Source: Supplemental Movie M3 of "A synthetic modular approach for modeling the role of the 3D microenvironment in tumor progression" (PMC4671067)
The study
The authors build synthetic poly(ethylene glycol) (PEG) hydrogels that cells can degrade (crosslinked by a matrix metalloproteinase-sensitive peptide) and adhere to (CRGDS peptide), and use them to study the growth and movement of human melanoma cells, with or without dermal fibroblasts cultured nearby.

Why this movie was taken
To compare patient-derived tumour tissue with a melanoma cell line (WM239A) in equivalent gels. A human melanoma (MB947m, from a lymph node metastasis) was passaged under the skin of nude mice, harvested, diced and encapsulated in a PEG hydrogel. Greyscale transmitted-light view, single panel, no fluorescent marker; the large dark mass is taken to be the tumour piece. Movies were drift-corrected and contrast-enhanced. The printed clock runs from 00:00 to 20:00 hr over 41 frames, about 30 min apart. The length of the scale bar, the time since encapsulation and whether fibroblasts were present are not stated.

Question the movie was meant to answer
How do the tumour piece, its edge and the surrounding gel look over time, and what, if anything, do cells there do?

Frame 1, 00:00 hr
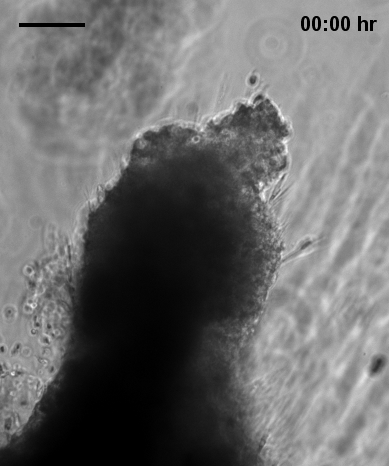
A piece of human melanoma, grown under the skin of a mouse, sits in a PEG gel that gives cells two things: CRGDS sites for their integrins to grip, and crosslinks their matrix metalloproteinases can cut. In closely similar gels the mesh is only tens of nanometres wide, so cells must cut their way through, and WM239A melanoma cells can do so (PMC3857815). The movie asks whether cells of patient-derived tissue do too.

The tissue already appears to be engaging the gel. Its core is too thick, and possibly too pigmented, to transmit light, but individual cells show at the thinner margin. Fine processes fringe parts of both flanks, a few fainter ones rise from the upper margin, and on one side a spindle-shaped cell reaches outward, its body clear of the tumour and its trailing end still touching it, the shape expected of mesenchymal-type invasion. A small rounded cell lies just off the tip, joined to it by faint strands, and many rounded cells or fragments gather along the opposite flank; these could be shed, dying or simply not spread. The blurred streaks beyond the spindle cell lie out of focus and may be elongated cells or gel texture. Without a marker, outgrowing cells could be melanoma or mouse stroma, and one frame cannot show movement.

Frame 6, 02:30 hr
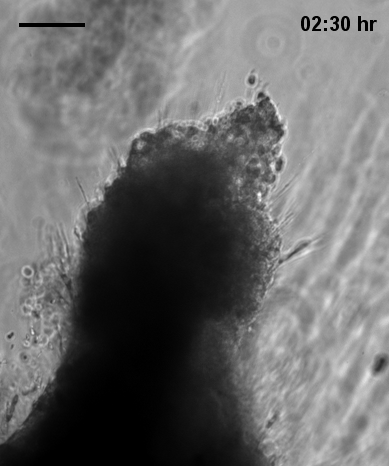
The tumour margin is extending more processes into the gel while its bulk stays put. Fine spikes lengthen and multiply along both flanks, and one that was a mere stub at 00:00 stands clear of the flank opposite the spindle cell by about 01:30. The upper margin joins in, with short dark spikes by about 02:00. Growth over tens of minutes to hours fits actin-driven protrusion, probably with integrins gripping CRGDS and local crosslink cleavage, though neither is visible here. The spindle cell looks darker and slimmer, but its tip has hardly advanced and its rear still touches the tissue, so it is anchored and probing rather than migrating away.

In the thin lobe at the tip, a compact, smooth edge gives way to distinct rounded cells, suggesting looser cell–cell contacts or rounding by stressed cells; a focus shift could add to this. Among the loose cells on the other flank, the rounded ones rearrange and elongated ones become clearer near the base. The rounded cell off the tip has neither spread nor moved.

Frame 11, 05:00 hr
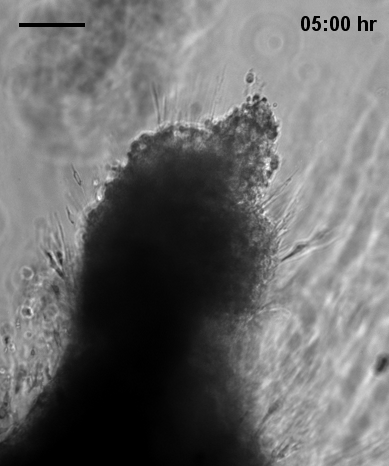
Invasion is moving from probing toward cell bodies entering the gel. On the flank opposite the spindle cell, the lone thin process seen at 02:30 has given way to a slim cell body lying farther out, with a second one below it nearer the margin. This fits a cell sending a process ahead, then squeezing its body and nucleus along the path, probably by local MMP cleavage and actomyosin pulling. Lower on that flank, elongated cells have become darker and thicker.

The upper margin, which bore only short or faint spikes at 02:30, now carries long, straight ones that have grown steadily, so outgrowth is strengthening around the tissue. The original spindle cell has begun to advance, its front reaching farther out while its rear still lies at the margin.

The tip lobe narrows slightly and small round cells or fragments bead its apex, perhaps through contraction or shedding. The rounded cell beyond it, held by its strands, still has not spread, so not every cell that meets the gel elongates in it within these hours.

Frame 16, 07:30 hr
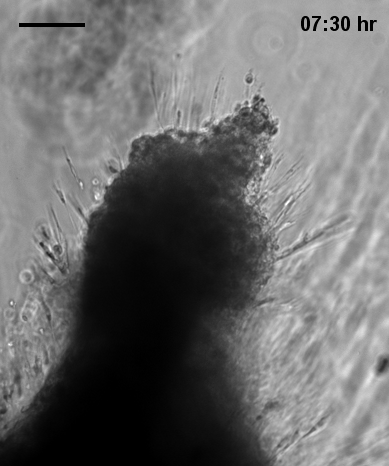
Invasion is now a radial outgrowth of elongated cells, with bodies following their leading processes at different paces. On the flank opposite the spindle cell, the lower of the two slim cells has carried its body well outward, while the outer one has mainly lengthened its front. The spindle cell's front advances steadily, yet its rear strand still reaches the margin, so protrusion is outpacing rear release, or other cells are following along its path. Thicker bodies now lie among the spikes above it and on the upper margin, and another elongated cell extends from the base. Such straight paths would fit cells keeping a stable front and cutting a narrow channel, though proteolysis remains unseen.

Meanwhile the tip lobe draws inward, its notch deepens and its translucent margin turns more opaque. This suggests the tissue is compacting, probably through actomyosin tension, although cell loss could contribute. The rounded cell beyond the tip still does not spread.

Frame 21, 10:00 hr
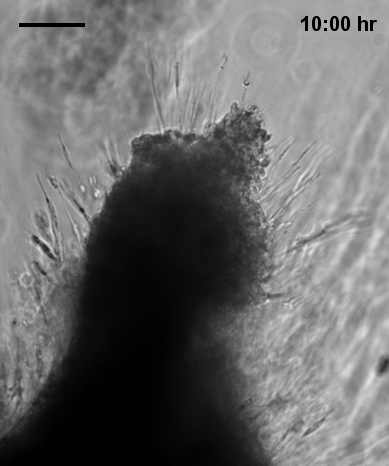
Cells are now travelling along the tracks their processes opened. On the upper margin, a thick dark body sat near the tissue at 07:30 while a process tip already stood far out beyond it. By 09:00 dark material is stretched along this path, and by 10:00 it has gathered into a compact length close behind the tip. This looks like a body moving about 0.6 of the scale bar in 2.5 hours, while the tip itself stalls, although two neighbouring cells could contribute. A nearby small body follows a fine leading process that lengthens ahead of it. On both flanks the fronts keep advancing in nearly straight lines, which fits persistent actin-driven protrusion with the nucleus pulled up behind it, probably through a channel cut by MMPs.

The original spindle cell's body now lies farther out, with only a faint strand toward the tissue. Its rear may be releasing, although the tumour edge also pulled back, and its forked front could be two cells.

The tip lobe keeps shortening and rounding, with loose round cells along its side, so compaction continues while cells leave. The round cell beyond the tip shifts slightly inward with the lobe, as its thread would predict.

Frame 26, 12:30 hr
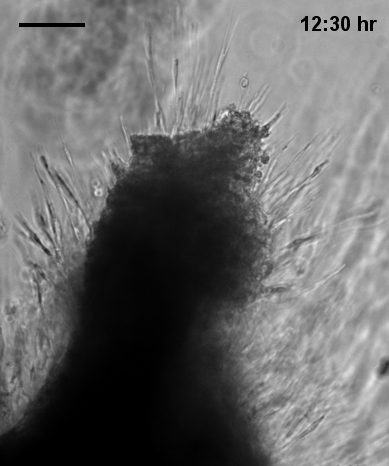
Invasion has now recruited the tip lobe, which until now mostly compacted and beaded with round cells. A short, dark process appears at its outer corner by about 11:00 and lengthens steadily, and finer ones follow near its apex. Some cells there are therefore viable and can grip the gel, so compaction and invasion proceed together. Round cells along the lobe's side and the tethered cell still do not spread, so behaviour varies.

Elsewhere, established cells advance at uneven speeds. Between the lobe and the spindle cell, a front nearly stalls while a thick body gathers close behind its tip, probably the nucleus catching up. Below, a thin process extends far into the gel. On the opposite flank, bodies follow their fronts outward, and toward the base elongated, roughly parallel cells increasingly replace the loose round ones, through spreading, death, new arrivals or a change of focus. The upper margin gains new spikes.

The original "spindle cell" now looks like two cells in line: the inner body shortens and stays put while the outer front advances. Rear release is therefore less likely than a follower sharing the leader's track, although a faint strand still joins them.

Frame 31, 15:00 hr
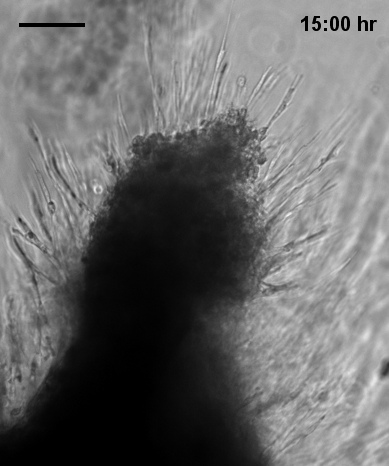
Invasion proves reversible for individual cells, although outgrowth as a whole continues. The far front ahead of the original "spindle cell" pulls back steadily from about 13:30, by roughly 0.8 of the scale bar, ending as a straight process joined to the inner body. Lost adhesion followed by actomyosin contraction could explain this, though drift out of focus may contribute. My leader-and-follower reading is therefore less secure: both parts could belong to one stretched cell.

Other cells keep advancing. At the lobe's outer corner, the new process lengthens and a cell body now lies well along it, so this late-starting cell is truly leaving the tissue. Nearer the spindle cell, the front that had stalled extends again ahead of its thick body, as expected if protrusion and nuclear advance alternate. On the opposite flank, a dark body moves farther outward.

At the other end of the upper margin from the lobe, the tissue's square corner softens into rounded cells while barely changing position, suggesting weaker cell–cell contacts or stress there rather than compaction. The tethered cell stays round.

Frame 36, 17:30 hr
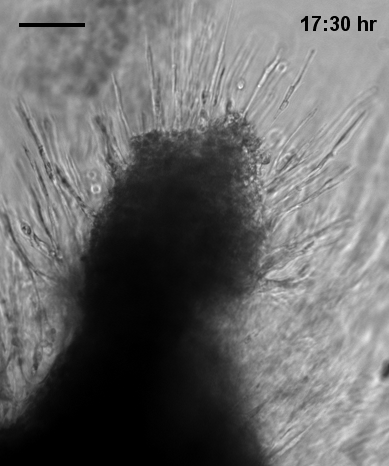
At least one invader now seems to have separated from the tumour. The late-starting cell at the lobe's outer corner pushes its front steadily outward, and by 17:30 its tapered rear ends in the gel, short of the margin. Rear adhesions have probably released, completing the protrude–pull–detach cycle, although a thin out-of-focus tail could remain.

Others are still moving their bodies. On the opposite flank, a thick body slides outward along an existing track from about 16:00, and a rounded body behind a fine process elongates and merges into it, as expected of a cell squeezing through a narrow path. Compact dark bodies also emerge on the upper margin, one by 16:00 and a second behind it by 17:00, so the tissue still supplies cells.

Near the spindle cell, a front again reaches far out, so the earlier retraction may have been temporary. On the other flank, an elongated cell's front rounds up at 17:30; retraction, division or stress could explain this. The tethered cell remains round.

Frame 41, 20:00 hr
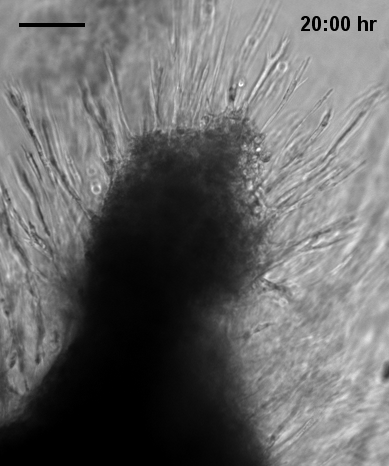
The tumour is still feeding cells into the gel at 20 hours, and established invaders keep advancing, so outgrowth shows no sign of exhaustion. On the upper margin, a compact dark body that sat against the tissue leaves it and moves a short way out. On the flank opposite the spindle cell, several fronts and bodies push outward along their straight tracks. Between the lobe and the spindle cell's track, an oval body becomes distinct at 19:00, then elongates outward by 20:00, perhaps a nucleus squeezing along its track, though its sudden arrival suggests it first entered focus.

Progress remains uneven: the late-starting cell's front stalls, then draws back slightly after 18:30, and thin branches split off beside its body. The cell next to it, at the lobe's apex, forks into a clear Y by 18:00 yet keeps its reach, so branching does not always mean losing ground. A thin strand now runs from the late-starting cell to the margin, so my claim that it had detached is less secure. The rounded front seen at 17:30 elongates again, arguing against death.

Round cells along the lobe's side stand out more clearly, consistent with continued loosening. Whether invaders are melanoma or mouse stroma, and whether MMPs cut their paths, remains untested here.

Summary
This melanoma tissue works as a source of cells that invade a gel they can grip and cut. Cells send out thin processes, probably actin-driven and anchored through CRGDS, then draw their bodies along the same path. At 00:00 the margin carries short or faint spikes and one spindle-shaped cell. By 05:00 long processes reach out from the upper margin and slim cell bodies lie in the gel beside the flank. By 10:00 outgrowth is radial, with bodies well out along their tracks. The thin tip lobe joins late: a process appears at about 11:00, and a cell body lies along it by 15:00. Progress is uneven, as fronts stall, pull back or fork, and full detachment was never certain. By 20:00 elongated cells crown the tissue and new bodies still leave it. Meanwhile the lobe shortens and rounds, probably through actomyosin tension or cell loss, and round cells loosen along its side. On the flank opposite the spindle cell, round cells near the base give way to elongated, parallel ones.

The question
The movie answers this clearly for what the tissue and its edge do. The dense core keeps its general place, the lobe compacts, the base edge on the flank opposite the spindle cell creeps outward by about a third of the scale bar, and elongated cells spread from nearly all the visible margin into the gel; comparing 00:00, 10:00 and 20:00 shows this best. Cell body movement is visible in the upper margin between 07:30 and 10:00 and at the lobe's corner at 15:00.

The gel is not quite still. Beyond the spindle cell, its blurred texture and a dark mote shift steadily away from the tissue, by about a fifth of the scale bar in 20 hours, more than the blurred mass beyond the upper margin moves. Swelling, pushing by the outgrowth or residual sample drift could explain this.

It answers only partly what the cells are and how they move. Melanoma cannot be told from mouse stroma, MMP cutting and adhesion are unseen, and out-of-focus cells are missed. Other work pulls both ways: melanoma xenografts are typically more than 90% tumour cells, but their stroma is mouse (PMC9981214), and in similar gels dermal fibroblasts are elongated and multipolar while WM239A cells can migrate rounded (PMC3857815). The comparison with WM239A needs a labelled, matched movie.

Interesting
1. The lobe compacts while cells leave it (05:00 to 20:00). Tissue contraction and invasion may share actomyosin tension, although cell loss could also shrink it. The shrinkage is fairly certain, its cause is not. Blebbistatin or ROCK inhibition, with a viability dye, would separate these.

2. Invaders keep nearly straight, outward paths, and bodies reuse them (07:30 to 20:00). A self-cut channel could enforce persistence, or a gradient from the tissue could steer cells. The pattern is clear, the explanation is a guess. Tracking cells with a fluorogenic MMP substrate, MMP inhibition and a less degradable gel would test the channel; an imposed gradient would test steering.

3. Cells differ in behaviour: the lobe starts late, and round cells along its side and the tethered cell never visibly spread. They could be stressed, dying or a different cell type; a round shape alone does not rule out invasion, since rounded melanoma cells can migrate in such gels (PMC3857815). I am moderately sure of the difference. Human- and mouse-specific staining with live/dead dyes at the end of imaging would identify them.

